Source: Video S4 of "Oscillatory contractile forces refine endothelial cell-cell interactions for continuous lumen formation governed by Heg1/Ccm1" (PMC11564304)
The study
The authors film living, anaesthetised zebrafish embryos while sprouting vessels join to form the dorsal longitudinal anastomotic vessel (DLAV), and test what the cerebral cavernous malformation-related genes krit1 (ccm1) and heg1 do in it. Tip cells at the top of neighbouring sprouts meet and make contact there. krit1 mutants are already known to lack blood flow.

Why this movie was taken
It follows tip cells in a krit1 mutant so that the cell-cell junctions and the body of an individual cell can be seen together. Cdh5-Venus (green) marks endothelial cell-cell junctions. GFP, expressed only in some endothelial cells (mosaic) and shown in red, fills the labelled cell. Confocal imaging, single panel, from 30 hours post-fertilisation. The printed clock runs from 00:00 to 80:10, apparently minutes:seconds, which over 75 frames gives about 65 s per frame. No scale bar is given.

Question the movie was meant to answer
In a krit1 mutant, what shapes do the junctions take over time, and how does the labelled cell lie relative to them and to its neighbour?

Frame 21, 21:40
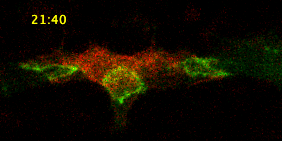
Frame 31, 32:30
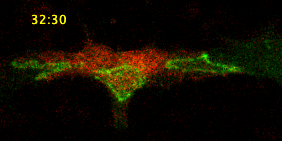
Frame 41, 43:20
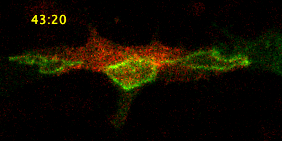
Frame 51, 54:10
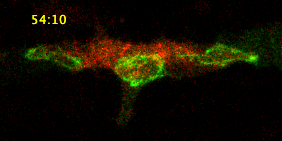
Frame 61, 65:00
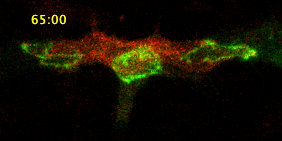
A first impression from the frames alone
Both lateral contacts withdraw from the cell centre in the same few minutes. Frames: when the neighbour-side strand recoils between 43:20 and 45:30, the inner end of the opposite contact also retreats outward and ends in a bright transverse bar by about 47-50 min. The stalk ring loses its pointed corner soon after. The stalk does not shift noticeably across the recoil, so drift alone does not explain opposite displacements on the two arms. Inference: a cell-wide change in tension or cortical contractility in the shared labelled cell could release both ends, instead of a local failure at one strand. Both contacts shorten together again at 76-80 min, a possible second episode.

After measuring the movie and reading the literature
Two cell contacts fade together once, link unproven
In one mutant fish cell, the inner strands of its two side contacts dimmed within about a minute of each other, once; one then snapped back about 5 µm for good while the other barely moved and recovered within minutes, and nothing in the film shows that the two are linked.

The tests this claim most needs cannot be run: there is no myosin or RhoA signal, and no other movie opened (0 of 5) shows one cell with both contacts complete. The reader's own refuting test, uncorrelated velocities, came out against the claim, but it is a weak test here.

The cell is a GFP-labelled krit1-mutant endothelial cell with a contact on each arm. On the right, a thin cadherin strand reaching almost to the stalk ring loses its signal (57 to 7.5 in frames 41-43) and its end recoils about 17 px, roughly 5 µm, for good. Drift does not explain it: the gap between the two inner ends rises from 74-77 to 91 px by frame 43.

On the left, the inner strand dims at the same moment, 54 to 31 between frames 42 and 43. So the timing is genuine, in one event in one cell. But the left end shifts only 4-6 px and is back by frames 51-54. The bright bar is not a withdrawn end: it brightens in place and then moves inward, from 68 to 82 px.

Evidence for a link: the left dimming is in the lowest 2% of steps, and fade steps correlate at r=0.30, nominal p=0.03. Without the event this falls to 0.01. Two of three right outward steps (frames 24 and 43) have a left outward step; the third (62) is opposite. The frame-24 pair coincides with a stage jump. Smoothed velocities hint that the left follows by 4-5 frames, not significant once the lags tried are counted.

Evidence against: only 1 of 4 left outward steps is paired, and zero-lag velocity correlation is zero to negative. Drift and reference noise push that value down, so it fails to show a link rather than disproving one. Labelled area does not change. The late episode is 4-5 px, staggered and cut off.

I favour two local remodelling events that overlapped once, about 70%. The paper describes contorted mutant junctions that twist and collapse, with reduced junctional Myl9a, and DLAV junction protrusions oscillate over about 6 min. A shared trigger (15%) or a passive knock-on (10%) remains open. Fig. 3F uses this movie but shows only the left contact at four other times. What is left as new is a single coincidence, so interest is low.

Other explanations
(a) Cell-wide change in tension or contractility (about 15%). For: near-simultaneous dimming, a possible paired step at frame 24, a weak hint at frames 71-75. Against: left recovers and right does not; the frame-62 step is opposite; only 1 of 4 left steps is paired; labelled area is steady; the paper reports reduced Myl9a at krit1-mutant junctions, although that does not rule out contraction elsewhere in the cell. 
(b) Passive knock-on from failure of the right strand (about 10%). For: right starts about one frame earlier, left is lowest 4-6 frames later, and smoothed velocities have a lag peak at 4-5 frames. Against: that peak is not significant after allowing for the lags tried (p 0.10-0.38 in smoothed fits that include the event from frame 1 or 21 with a 4-5 frame peak, otherwise higher), and the stalk hardly moves. 
(c) Imaging effect such as a tilt or depth change dimming thin strands (about 5%). For: the loops lie at different depths (paper). Against: ring sharpness unchanged and the left bar brightens as its strand dims. Drift alone is excluded for the right recoil by the gap.

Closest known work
Nearest: PMC11564304 (source, opened). Same movie, mutant and vessel; reports contorted junctions that twist and collapse in krit1/heg1 mutants and loop retraction in wild type. Left as new: only that two contacts of one cell dimmed together, once. 
PMC6119192 (opened, passages): junction-based lamellipodia at DLAV junctions with a median of 6 min, a timescale like the left fade and return; the passages read do not concern krit1 or coupling between two contacts. 
PMC12848307 (opened, passages): Krit1 anchors circumferential actomyosin bundles and ccm1-deficient cells contract poorly; concerns vessel constriction at 2-4 dpf. 
PMC5680264 (not opened, abstract only): VE-cadherin tension sensor in zebrafish. 
One search for coordinated retraction of two contacts of one endothelial cell returned nothing matching; that is not proof of absence.

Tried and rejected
1) A fixed high-threshold tracker jumped between structures; replaced by the median of ten settings with jump rejection. The last right value was set by eye in checks. 2) The first background-spot track was captured by the cell edge; redone by continuity. 3) Positive control: a half-strength copy of the right trace added to the left raises r to 0.29-0.40; moderate sensitivity only, and it does not remove the negative bias from the shared reference. 4) Lag search with correction for 13 lags: nothing significant. 5) Fade correlation repeated without the event: gone. 6) Kymographs of four other movies: no cell with two complete contacts. Could not be run: myosin or RhoA imaging, other cells, wild-type base rate.

